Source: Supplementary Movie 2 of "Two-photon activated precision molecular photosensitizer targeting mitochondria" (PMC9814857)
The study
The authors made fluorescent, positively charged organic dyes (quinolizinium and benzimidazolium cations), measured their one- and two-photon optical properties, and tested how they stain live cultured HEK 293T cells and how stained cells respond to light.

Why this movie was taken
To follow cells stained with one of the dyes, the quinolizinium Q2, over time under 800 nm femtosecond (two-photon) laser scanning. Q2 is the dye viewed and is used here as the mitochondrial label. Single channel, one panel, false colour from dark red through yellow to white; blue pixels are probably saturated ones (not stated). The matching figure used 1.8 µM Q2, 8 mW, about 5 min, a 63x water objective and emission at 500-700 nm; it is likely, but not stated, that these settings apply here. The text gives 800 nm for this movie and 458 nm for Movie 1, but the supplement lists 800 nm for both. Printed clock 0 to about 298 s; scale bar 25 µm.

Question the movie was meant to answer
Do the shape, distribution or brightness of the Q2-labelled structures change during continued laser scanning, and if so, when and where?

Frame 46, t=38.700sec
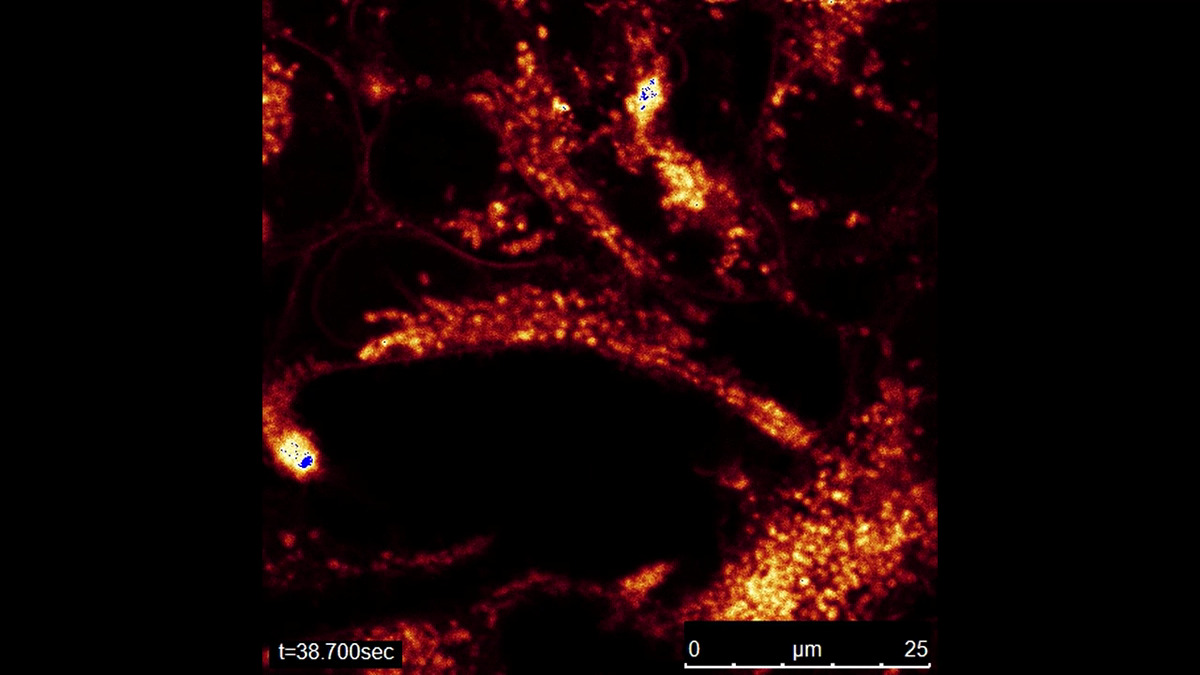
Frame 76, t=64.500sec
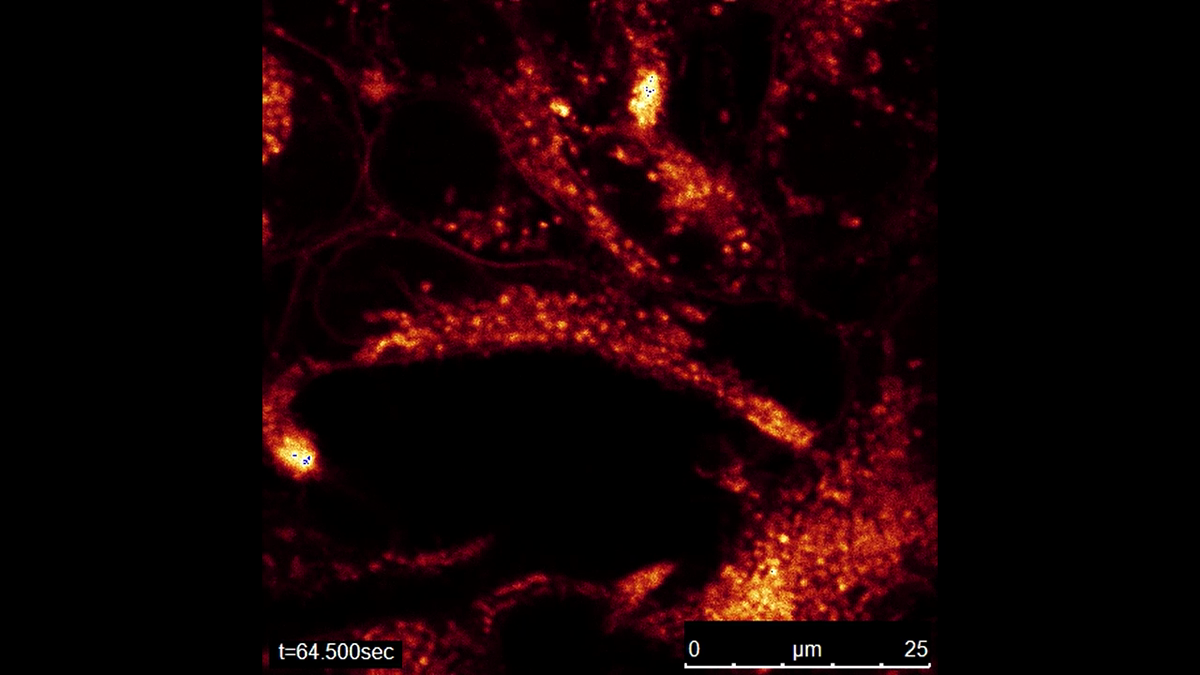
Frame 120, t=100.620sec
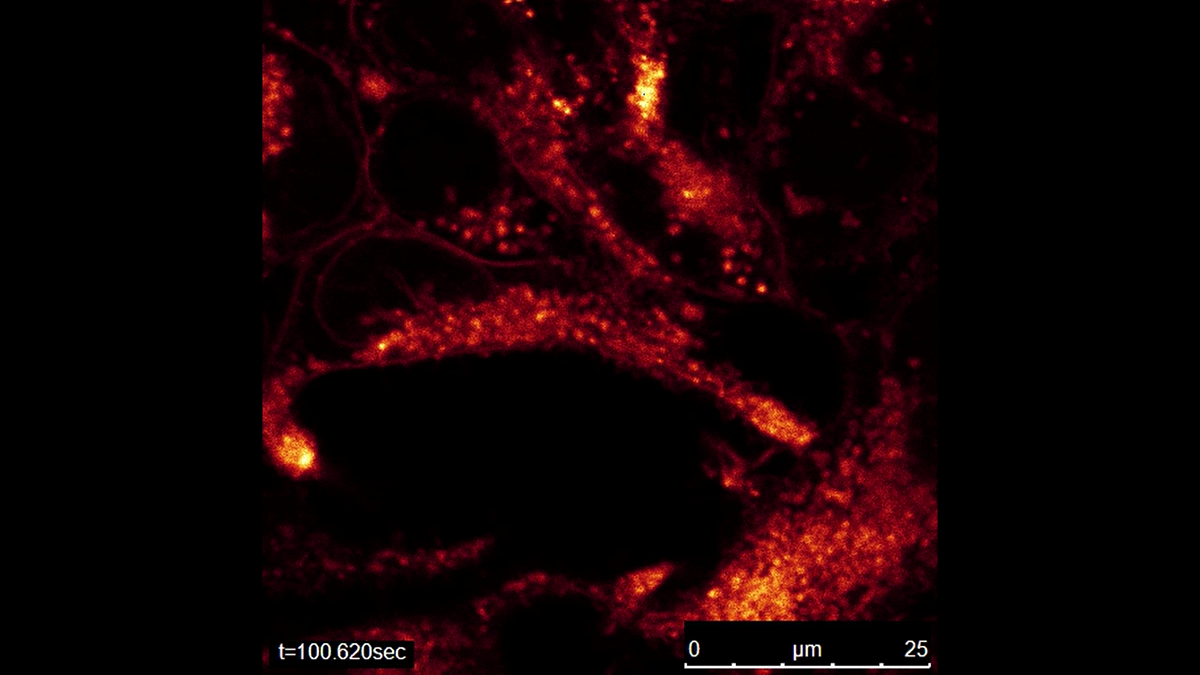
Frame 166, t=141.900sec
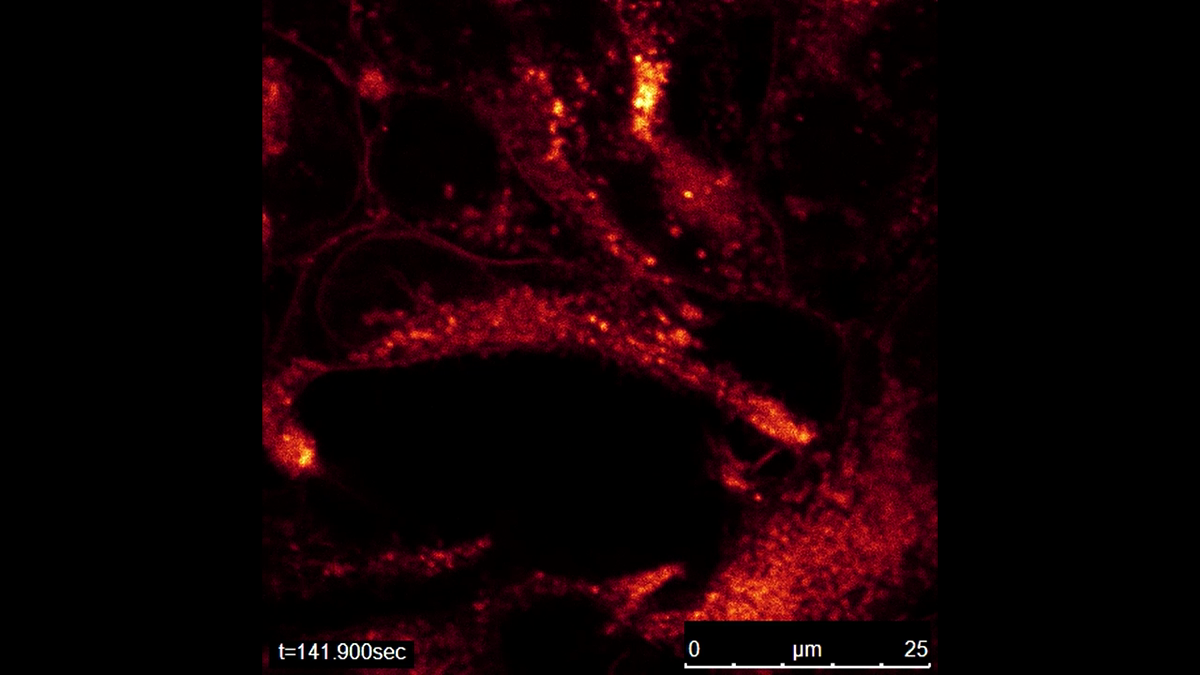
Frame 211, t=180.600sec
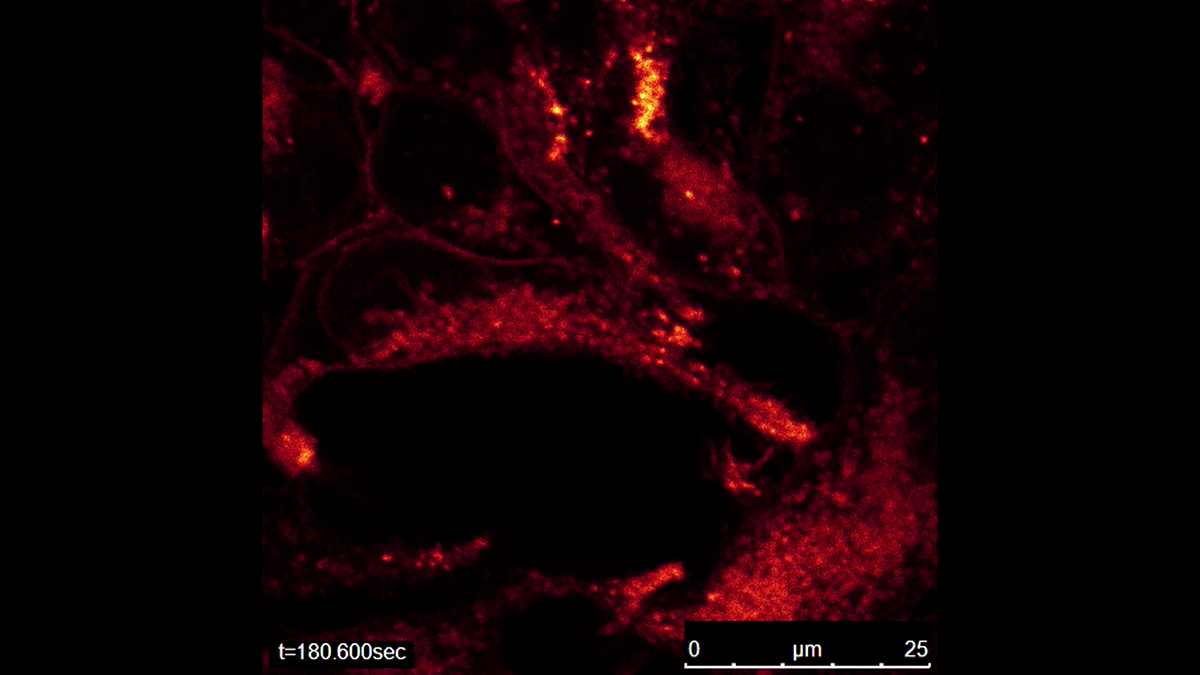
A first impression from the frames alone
Some of the most heavily stained mitochondria fail last, not first. Seen: the two clumps start saturated. They remain the brightest sites past about 75 s, and the upper one is still brightest at the end. Sparse single rods around the upper-right nucleus are nearly gone by about 50-60 s. Established: if each mitochondrion is damaged by its own photosensitiser, more dye should mean more reactive oxygen and earlier failure. Inference: load alone does not set failure time. Packing, local oxygen depletion (less singlet oxygen), shared antioxidants or a non-mitochondrial store may protect the clumps. The dense cluster, also saturated at first, fails by about 65 s, so packing is not a full explanation either. Clipping and self-quenching could hide early loss in the clumps.

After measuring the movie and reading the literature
Brightest clumps keep dye longest; failure time unknown
Under laser scanning, two very bright dye-filled clumps fade later than their surroundings, but dye brightness does not track the loss of mitochondrial graininess, so nothing in the movie shows that the mitochondria in those clumps are damaged last.

The tests that would settle the reader's claim cannot be run here: there is no unclipped detection, z-stack, lifetime or second mitochondrial marker, and the cores of both clumps are too saturated or unresolved to read their structure.

The brightness observation holds. Both clumps (2 of 2) fade later than the scattered rods and the dense cluster: 60% of starting brightness is reached at 186 s and 101 s, against 31 s and 57 s. The order survives in pixels that never clipped. Two corrections: the left clump finally loses 80% and is no longer a bright site, and the dense cluster was barely saturated.

That these mitochondria fail last is not supported, because dye is not a clock of mitochondrial failure in these movies. The paper's sign of damage is shape change. Using granular contrast shared by successive scans, texture and dye times are never positively related on four non-overlapping tile grids (rho -0.20 to -0.31, one of four significant). In Movie 1, 12 of 15 slowest-fading tiles had lost texture by the median time; in this movie 8 of 13. The cleanest example is the narrow right end of the arc: no clipped pixel, texture lost at 15-21 s, dye at 70% only at 132-163 s. It was not heavily stained, so heavy load is not needed for late fading.

The clumps themselves split. In the left one, rim texture halves by 18 s while total signal rises 10%. Clipping does not reproduce this, but its edges soften 23% over the same time, so blur or swelling remains possible. In the upper one texture hardly changes and the bright area migrates: it may be protected, refilled or not mitochondrial. Counting hand-picked bright ends in both movies, 3 of 5 lose texture early and dye late; 2 of 5 do not.

The best account, at about 55%, is that compact cell ends retain or are refilled with dye. That is inference. Packing protection keeps some support from weak density correlations, yet other packed regions fade earlier. That heavy load means late fading does not generalise: 6 of 12 brightest tiles here, 2 of 15 in Movie 1.

Fig. 7 shows this field and the surviving upper clump without comment; Figs 5, 8 and S17-S22 add no clump analysis. Dye leaving mitochondria without signal loss is known for TMRM (PMC3587568), and modelling makes dense regions more, not less, susceptible. What remains is a real brightness difference with an over-read meaning.

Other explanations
1. Clipping hides early loss (about 10% as main cause). For: both saturated for 60-90 s; left clump could only be measured at its rim. Against: never-clipped pixels also fade late; the unclipped arctip is equally late.
2. Real protection by packing, oxygen depletion or shared antioxidants (about 15%). For: dye-loss time rises weakly with local coverage (rho 0.20, 0.22) and with density in peaks (partial 0.27, 0.36); upper clump keeps its texture; 6 of 12 brightest tiles are late in the main movie. Against: dense cluster and lower-right cell, also packed, fade earlier; Movie 1 gives 2 of 15. No oxygen data.
3. Non-mitochondrial store or debris (about 10%). For: upper core unresolved in Fig. 7B; a compact blue spot in Movie 1 never fully desaturates. Against: clumps join rows of rods; the Fig. 5 Q2 panel shows general MitoTracker overlap, but contains no comparable saturated clump.
4. Motion, defocus or refilling from other planes (about 10% as the whole story). For: upper clump changes shape, left edge softens. Against: shifts of 0.1 px per scan in the left clump.
5. More dye, earlier failure. Brightness against dye time is near zero in tiles (rho 0.15, 0.04, 0.12, -0.02); at fixed density brighter peaks fade somewhat sooner (partial -0.22, -0.41), which regression to the mean can mimic. Not settled; image brightness is not dye per mitochondrion.
6. Relief of self-quenching could explain the left clump's early rise; untested.

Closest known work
Nearest opened: PMC3587568 (passages): TMRM in neurons; uncoupling releases dye from mitochondria while whole-cell signal rises, with unquenching. Same: granular dye lost without signal loss. Differs: TMRM, neurons, uncoupler or high dye exposure; no clump comparison. Left as new: only that bright compact cell ends under Q2 scanning fade late, with texture lost early in 3 of 5 hand-picked cases.
PMC9146742 (passages): model of TMRM as both ROS source and potential sensor, stochastic pore opening. Same: self-sensitised failure. Differs: cardiac model, no clumps.
PMC3150422 (passages): model where dense mitochondrial regions are more susceptible to ROS spread, opposite to packing protection.
PMC6009383 (abstract only; opening gave no matching passage): irradiating part of the mitochondria loaded with CMXRos depolarises others. No load test.
PMC11901654 (abstract only): singlet oxygen yield depends on dye concentration in solution.

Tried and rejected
Clipping as sole cause: rejected. Clipping as cause of the left texture drop: synthetic control negative. Defocus as cause of the left texture drop: NOT rejected, edges soften 23%. Interior texture test: impossible for the left clump; supports arctip (15 s) and Movie 1 right tip (15 s); upper clump interior never falls 25%. Movie 1 right tip: scan-to-scan texture correlation rises 0.76 to 0.89 rather than falling, against a simple loss of structure. Overlapping-tile p values replaced by non-overlapping grids, mostly not significant. Texture timing in sparse rods is unreliable: upper-right rods give 83 s by the 25% criterion and 26-52 s by midpoint; upper-left rods hardly fall. In the main movie texture came first in only 52% of tiles, dye first in 45% (93% and 4% in Movie 1). Repeated frames removed; last scan has a different display and nothing rests on it.

